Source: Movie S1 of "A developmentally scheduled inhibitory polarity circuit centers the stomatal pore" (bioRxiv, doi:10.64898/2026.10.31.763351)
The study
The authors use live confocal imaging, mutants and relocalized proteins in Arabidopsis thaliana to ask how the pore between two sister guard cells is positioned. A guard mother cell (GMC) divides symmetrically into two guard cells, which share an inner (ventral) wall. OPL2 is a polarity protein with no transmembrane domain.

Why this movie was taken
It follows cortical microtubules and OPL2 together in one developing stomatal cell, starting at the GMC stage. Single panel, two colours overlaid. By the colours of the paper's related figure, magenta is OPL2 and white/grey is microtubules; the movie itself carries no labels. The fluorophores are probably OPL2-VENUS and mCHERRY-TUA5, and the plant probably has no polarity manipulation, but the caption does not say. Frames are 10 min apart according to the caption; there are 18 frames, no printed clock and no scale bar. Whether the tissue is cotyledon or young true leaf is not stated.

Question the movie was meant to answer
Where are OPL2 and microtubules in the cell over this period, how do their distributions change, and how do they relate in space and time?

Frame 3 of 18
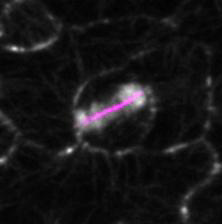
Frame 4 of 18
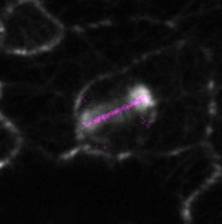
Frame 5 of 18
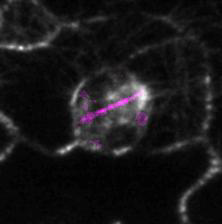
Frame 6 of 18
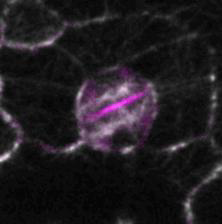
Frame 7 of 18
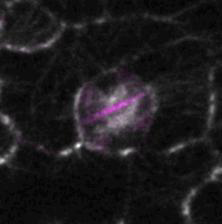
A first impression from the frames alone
OPL2 central bias emerges around plate attachment, with the first-attached end fainter and more diffuse. Seen: OPL2 is a fairly continuous line along the plate in frames 3-4. By frames 6-7, after probable attachment, it is strongest centrally, and the first-attached end looks broader and fainter than the late end. At this time microtubules along the wall are sparse. Inference: fusion with the parental membrane could let OPL2 diffuse away, be diluted or be removed from the ends, starting at the end that fused first. Attachment timing and wall geometry could then locate the centre without microtubules. A simple plate-age gradient fits less well, because the late, younger end is not the fainter one. A tilted plate, or a plastid near the first-attached end (rounded signal in frame 5), could also blur that end.

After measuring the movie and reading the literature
OPL2 leaves both wall ends after division
As the new wall between two young guard cells is completed, the polarity protein OPL2 changes from a line filling most of the wall to one concentrated at its centre, which the paper already shows; in this one cell the first-reached end fades about one frame earlier than the other, but a second cell in the paper looks opposite and the cause is untested.

The tests that this claim needs most could not be run: there is no membrane marker to time attachment, no MUS signal, and no second movie of this stage. One cell was measured.

A guard mother cell divides by building a wall outward to the parental membrane. The first reader saw OPL2 line this wall, then concentrate centrally, the first-attached end becoming fainter and more diffuse. They proposed that fusion drains OPL2 from the ends and so finds the centre without microtubules.

The central bias is real in this cell. Half-maximum width falls from 52-60 px in frames 3-5 to 46 and 33 px in frames 6 and 7. End-to-centre ratios fall from about 0.5-1.0 to 0.3-0.6, then 0.3-0.4. A uniform line passed through comparable clipping and compression stays above 0.8 in frames 6-7. Two measurements complicate this: frame 3 is already near 0.5 at both ends, and frames 8-9 look wide again, although clipping can hide a biased profile there.

The left end is fainter than the right in frame 6, beyond what compression gives a symmetric profile; in frame 7 the difference is within that range. So the left end fades about one frame earlier, once. The left deficit also returns in frames 9, 11 and 14, which fits a domain sitting off centre as well as it fits staged clearance. The left end remains high in frame 5 although its phragmoplast lobe has gone. The 'more diffuse' part is not supported.

The paper already contains the solid part. Fig S13A,B plots a central OPL2 peak 15 min after cytokinesis with little microtubule signal; Fig S10A is labelled 'Post-division narrowing of OPL2 domain'. Early bias or narrowing appears in 3 of 3 such cells shown, two of them expressing FAMApro:MUS. End order can be read in two cells overall: this one is for, Fig S13A is against by eye. The authors explain centring by MUS poles and OPL2 self-organisation. Loss by fusion alone fits badly with OPL2 reaching a pole in mus and with its largely non-exchanging fraction, although those data are from established domains.

Attachment-ordered change is known for PI(4,5)P2 in root cell plates (PMC10355833). That attachment triggers clearance of OPL2 end by end remains possible, at about 13%. Testing it needs OPL2, MUS and a membrane marker every 2 min in many cells.

Verdict: central bias genuine and already reported; end-to-end lag seen in one cell; cause untested and the fusion explanation not supported.

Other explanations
A. Fusion lets OPL2 escape or be diluted at each end in order of attachment (reader's view). For: left falls about one frame before right (1 of 1 cell); PI(4,5)P2 exchanges after unilateral attachment (PMC10355833). Against: left still high in f5 after its phragmoplast lobe has gone; deficit recurs in f9, f11, f14; Fig S13A looks opposite; large, nearly non-exchanging OPL2 fraction in FRAP; OPL2 reaches a pole in mus. Main cause of centring about 8%; contributor about 17%. Untested.

B. Plate age. For: ends are youngest and f3 is already centre-high. Against: flat in f4-5, then sharper. About 5%.

C. Tilt, focus or projection, or a domain sitting off centre in this cell. For the left-right difference: z depth unstated, drift up to about 6 px, deficit returns late. About 45% for that difference. Against for the central bias: present at both ends and in other cells.

D. Compression, clipping, display gain. Rejected for the f6-7 central bias and for the f6 asymmetry; sufficient for the 'broader' end, the f7 asymmetry and the f8 re-widening.

E. Plastid autofluorescence near the left end in f5: could inflate the f5 left value; not excluded, and it would weaken the sharp f5-f6 fall.

F. MTs locate the centre. Against: weak on the wall in f6-7; oryzalin result.

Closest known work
Nearest: the source preprint 10.64898/2026.10.31.763351 (opened). Same: central narrowing soon after division, ahead of MT focusing, with a MUS explanation. Left as new: only the lag between the two ends, seen in 1 cell.

PMC10355833, Sci Adv 2023 (opened at passages): PI(4,5)P2 is absent from the root cell plate until unilateral attachment, then appears, probably by passive diffusion from the mother membrane; the non-attached edge stays depleted. Same: attachment-ordered membrane change. Differs: a lipid entering, not OPL2 leaving; roots; no centring.

PMC10328556 and PMC13342852 (title and opening only): polarity-domain control of MTs in asymmetric divisions; stress-aligned stomatal divisions. Neither concerns OPL2 at the plate, from what was read.

Searches did not return the earlier OPL2 and MUS primary reports, so those are unchecked.

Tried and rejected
Compression or clipping as cause of the f6-7 central bias: rejected.
Compression as cause of the f6 left-right difference: I first thought it a likely part; a check rejects it.
Both ends falling together: corrected; the right end falls mainly f6 to f7.
Broader left end as real: not accepted.
f8-9 as true loss of central bias: not required; clipping hides a biased profile.
Black level as cause of the flat early profile: wrong direction (inference).
Absolute OPL2 loss: not measurable, display gain varies.
Movies S2 and S3 as replicates: wrong stage and genotype.

